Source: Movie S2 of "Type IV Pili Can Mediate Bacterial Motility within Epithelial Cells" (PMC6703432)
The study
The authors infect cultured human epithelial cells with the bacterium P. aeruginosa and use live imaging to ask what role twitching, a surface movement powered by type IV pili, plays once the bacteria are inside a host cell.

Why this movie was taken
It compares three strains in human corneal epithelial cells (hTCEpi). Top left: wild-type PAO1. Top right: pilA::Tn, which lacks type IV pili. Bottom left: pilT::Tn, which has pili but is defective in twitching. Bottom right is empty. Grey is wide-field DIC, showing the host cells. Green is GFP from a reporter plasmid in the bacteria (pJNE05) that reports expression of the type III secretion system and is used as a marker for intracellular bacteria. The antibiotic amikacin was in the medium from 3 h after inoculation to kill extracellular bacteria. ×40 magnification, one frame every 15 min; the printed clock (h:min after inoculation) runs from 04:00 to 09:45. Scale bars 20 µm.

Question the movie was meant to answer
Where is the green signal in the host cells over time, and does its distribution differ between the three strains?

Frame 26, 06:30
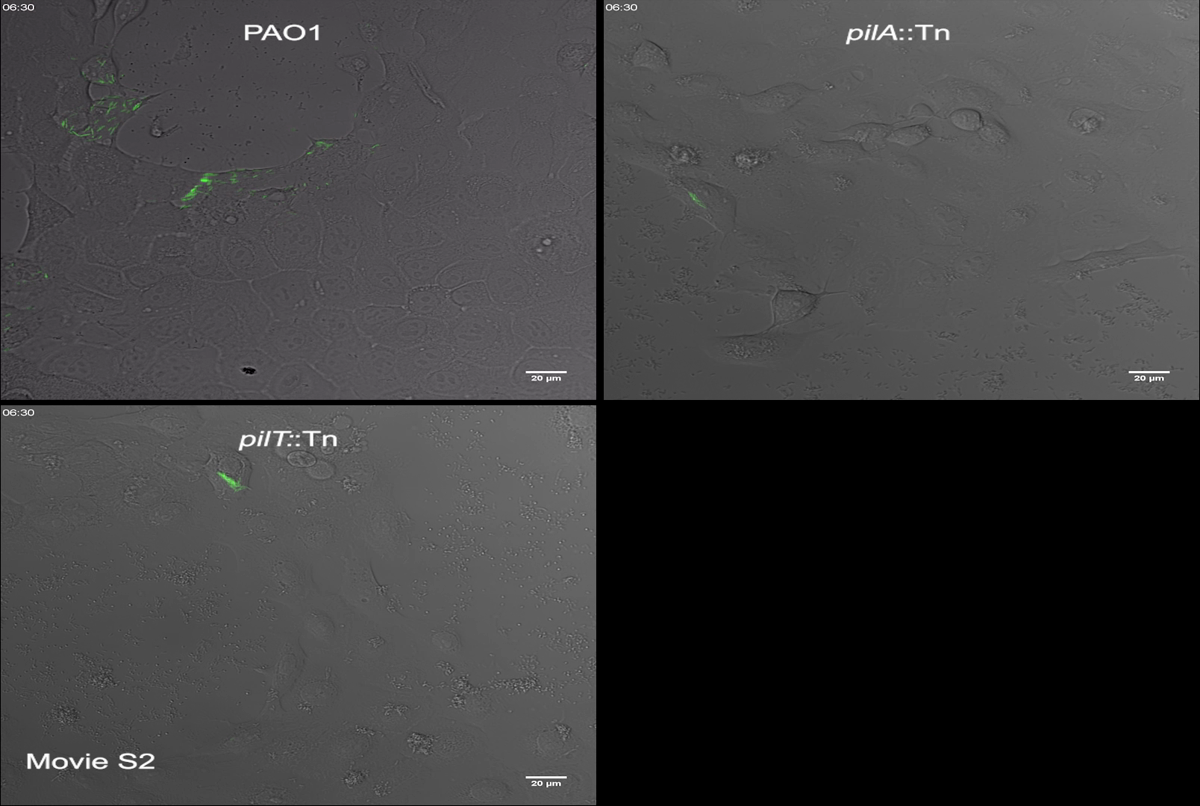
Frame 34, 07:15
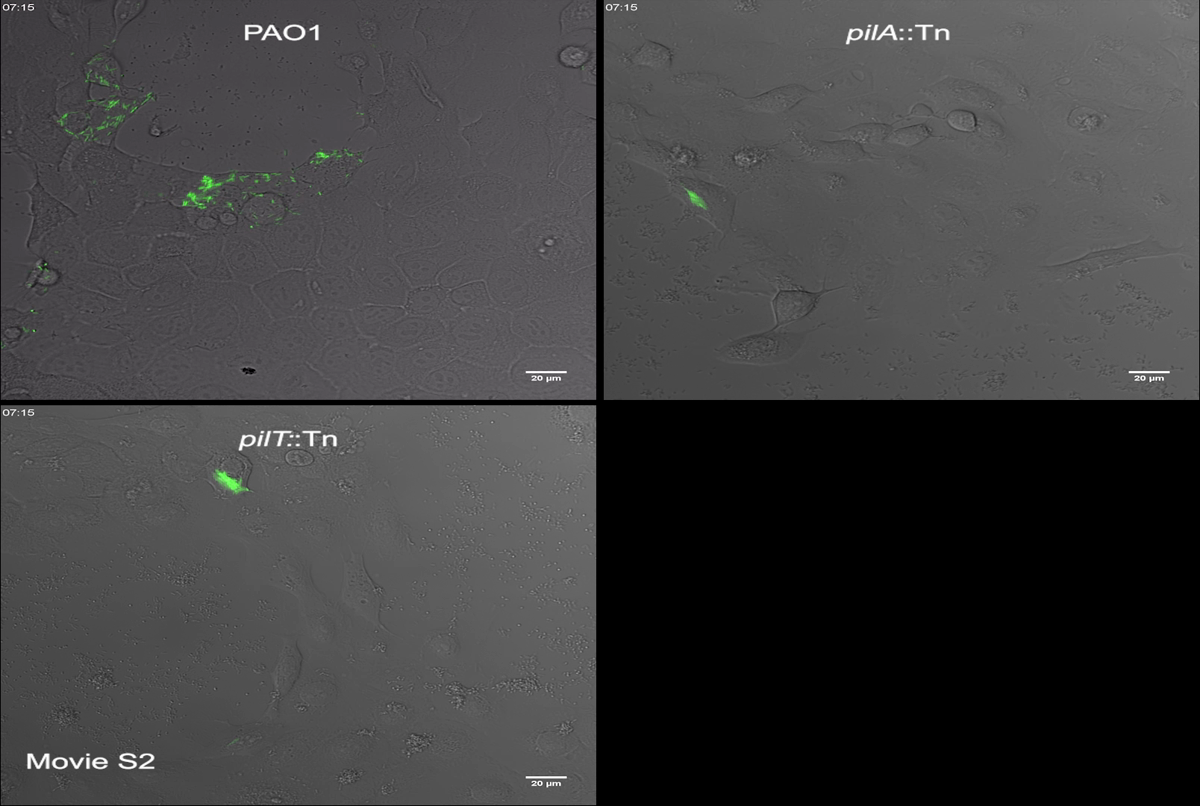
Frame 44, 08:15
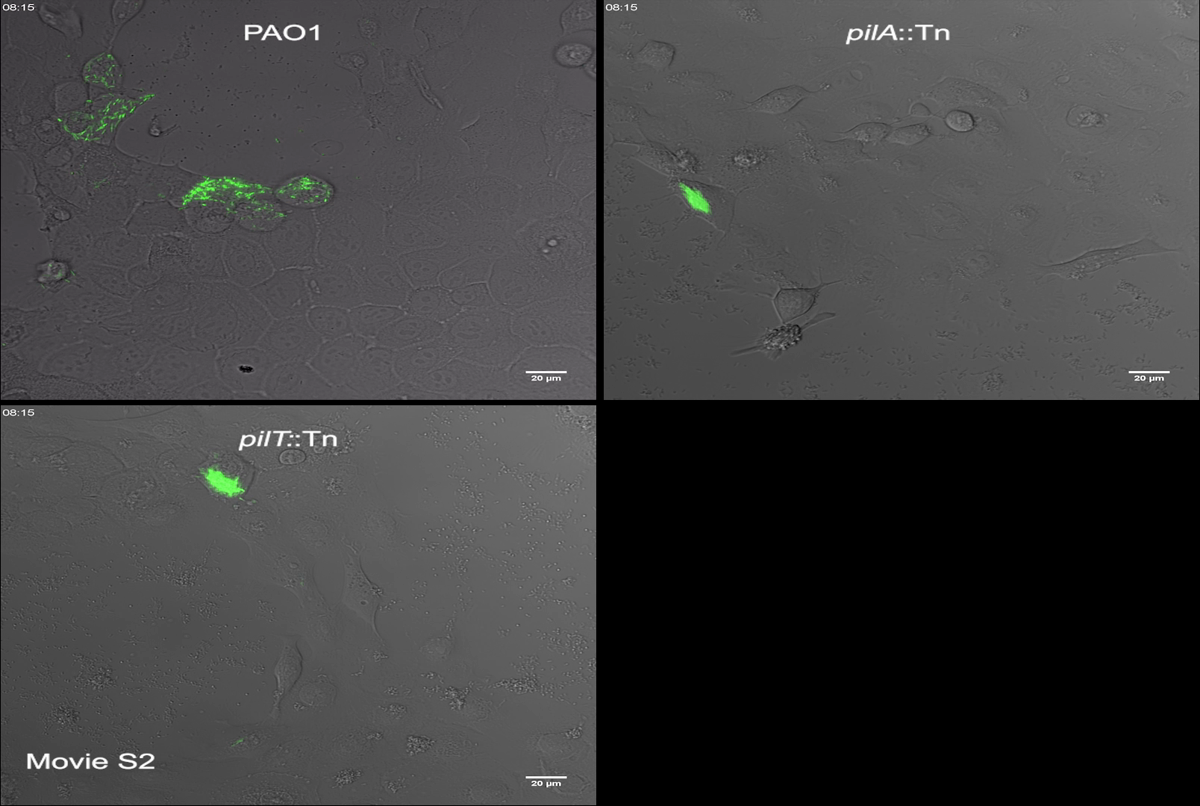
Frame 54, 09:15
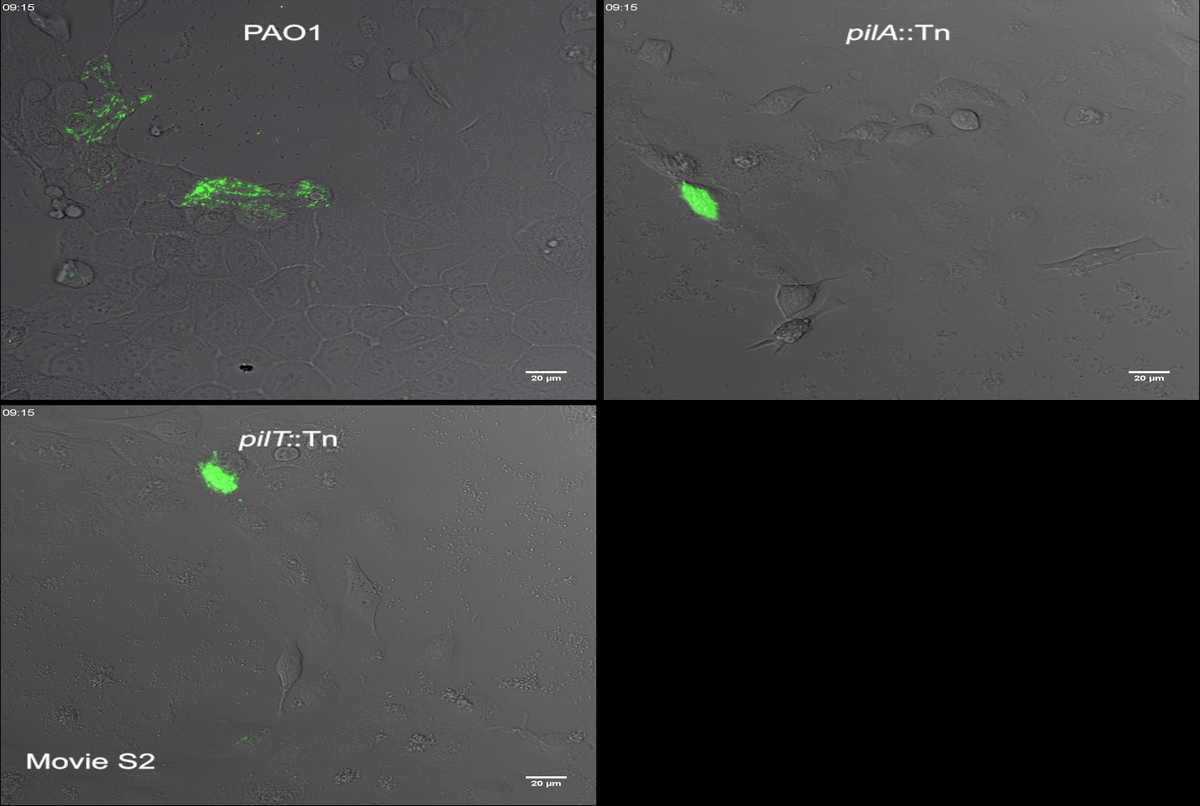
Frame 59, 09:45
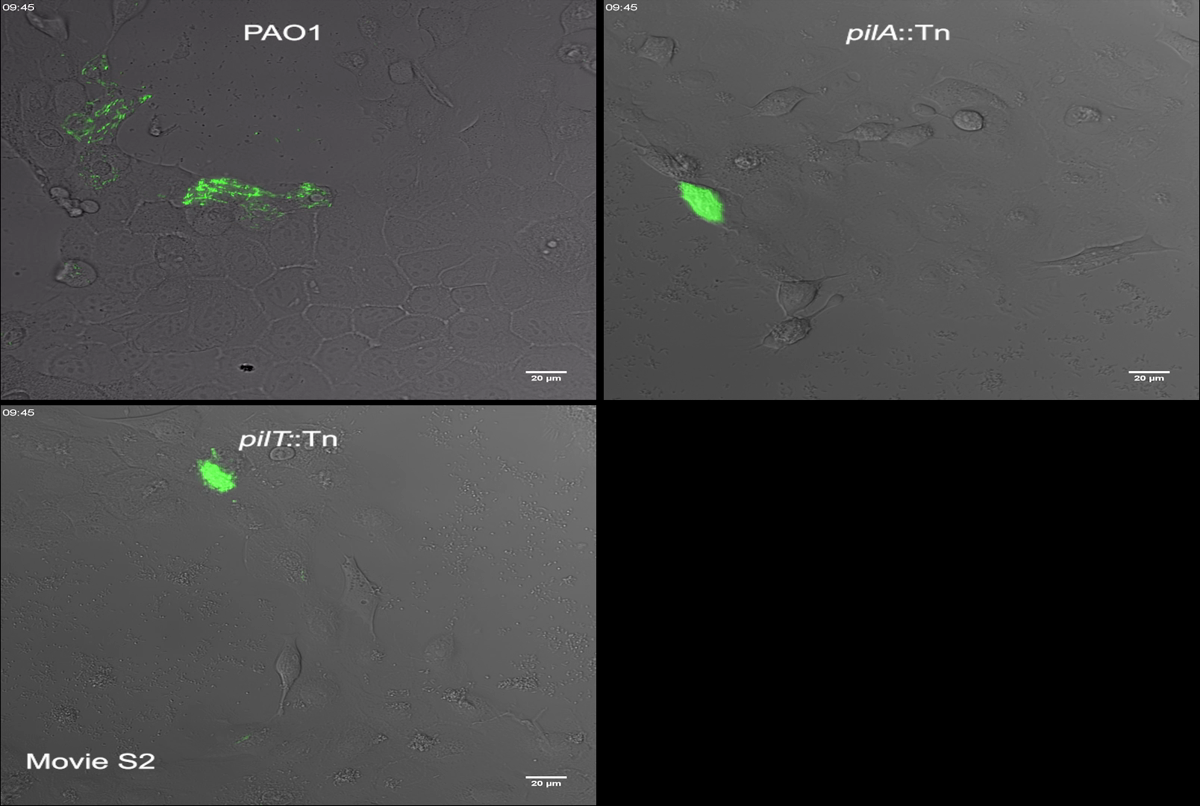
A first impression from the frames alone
A late-lit neighbour fills with dispersed rods around its nucleus as adjacent hosts fail. Seen: faint scattered rods appear from 07:45 in a cell touching the infected corner cell, multiply around the nucleus and keep rearranging to 09:45. Amikacin has been present since 3 h, which makes fresh invasion from the medium less likely. Inference: direct cell-to-cell passage from the failing neighbour, late T3SS induction in bacteria already inside, or uptake of host fragments. Direct spread would be an important role for twitching, but no crossing is seen.

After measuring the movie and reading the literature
Late-glowing bacteria appear in a neighbour cell
One human cell beside a heavily infected one began to glow late with bacteria around its nucleus; the first ones were dim and on the far side of the nucleus, which leans towards bacteria already inside switching on their reporter, but crossing from the neighbour cannot be ruled out.

What cannot be tested comes first: this movie has one reporter, which shows only bacteria expressing T3SS, and one frame per 15 min. It cannot show whether dark bacteria were already in the cell, or see a crossing. The account below is one cell in one movie.

The observation is real. A wild-type-infected field contains a cell, touching a heavily infected corner cell, with no green through 06:45. A faint rod is present by 07:15, then 2, 4, 7, 10 and finally 21-23 rods around the nucleus. By a stricter rule, onset is 07:45 as the reader said. Fig 1A shows this field at 7 h, and a faint mark there maps to where the movie first shows signal; each alone is close to noise, and they are two views of one experiment.

Two seen features lean towards late induction. The first rods are dim, though only one or two rods support this before 08:00, and they lie on the far side of the nucleus, 37-46 pixels from corner-cell green. Also, 7 of 8 hand-picked comparison cells first lit with no green within 43 pixels, including one pilA::Tn and one pilT::Tn cell with no other green in the field. So a lit neighbour or twitching is not always needed for first light after 05:00.

Several measurements go the other way. None of the 8 lit as late: 05:15-07:00 against 07:45. The one untreated wild-type comparator had green immediately beside it. Brightening was not followed in one bacterium; the first spot dimmed at 07:30 while another appeared about 14 pixels away. Rod number rose far faster than the average growth given in the Fig S1 legend (10.7-fold in 4 h), so more than one dark bacterium lit up or more than one arrived. Neither mutant panel showed a lit adjacent cell, as twitching-dependent spread would predict, but with one main infected cell in each this tests little.

Printed work makes the induction reading ordinary: silent T3SS-negative bacteria occur in the same or adjacent corneal cells (PMC9765609), and silent and expressing bacteria have been seen together with two colours (PMC13390426). Few silent populations were found in HeLa cells (PMC5930308).

I put late induction at about 55% and direct passage at about 20%. The corner cell's collapse is an unlikely trigger, since its signal was still rising. A second, constitutive colour from 3 h with fast imaging would decide. Interest is low to moderate: the paper shows the field without discussing this cell, and only its timing is new.

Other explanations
1. Direct passage from the corner cell, about 20%. For: cells touch; wild type twitches; count rises faster than average growth; neither mutant panel (0 of 2 infected cells) showed a lit adjacent cell, though that is too few to test. Against: no rod seen at the interface in the distinct frames; first rods dim and far-side. Not excluded: at 0.05-0.07 micrometres per second a rod could travel over 40 micrometres in 15 min, and the corner cell has some dim rods (0-31% at or below the brightest neighbour rod, 07:15-08:30). 2. Fresh uptake of surviving or released bacteria or host fragments, about 12%. For: green specks over the gap late. Against: amikacin from 3 h; no landing seen. 3. Passage from another cell, or from the lone object near x160, y195, green since 04:00, about 8%. It may lie in this or an adjoining cell, in which case the 'already inside' condition would be met in plain view; it stays at 1-3 peaks. 4. Focus or clipped display, about 5%. Clipping moves the onset but does not make 1 rod into about 21; focus changes could explain the early dimness.

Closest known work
Nearest: PMC9765609 (opened at search passages): same lab, hTCEpi, pJNE05; T3SS-negative vacuolar bacteria persist in the same or adjacent cells as cytosolic T3SS-positive ones. Left as new: only the timing in one cell, first light at 07:00-07:45 beside an infected cell. PMC5930308 (opened): bistable T3SS, activation inside cells; T3SS-positive bacteria stayed within HeLa cell borders; few silent populations. PMC13390426 (opened): constitutive plus T3SS reporter, silent bacteria inside cells with expanding T3SS-on ones; nearly the test the reader proposed. PMC11112991 (opened): review proposing T3SS-negative entry and later expression. PMC8853526 (opened): same assay, host survival during spread. PMC3776860 (abstract only): T3SS mutants in perinuclear vacuoles.

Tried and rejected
Repeated frames: present, handled. Background rise: 2 of 2 control boxes stay empty. Rods at the interface: none seen. One-rod brightening: not supported, the first spot dims at 07:30. Lone object as source: neither shown nor excluded. Corner-cell collapse as trigger: its signal is still rising at onset; diffuse green over its nuclear region comes later (0 at 07:15, 1.5 at 07:30, 3.8-8.5 from 08:00), and out-of-focus bacteria could give it. DIC could not separate dark bacteria from host granules before 07:00. An automatic all-movie onset list mixed cells with debris and was not used for counts.

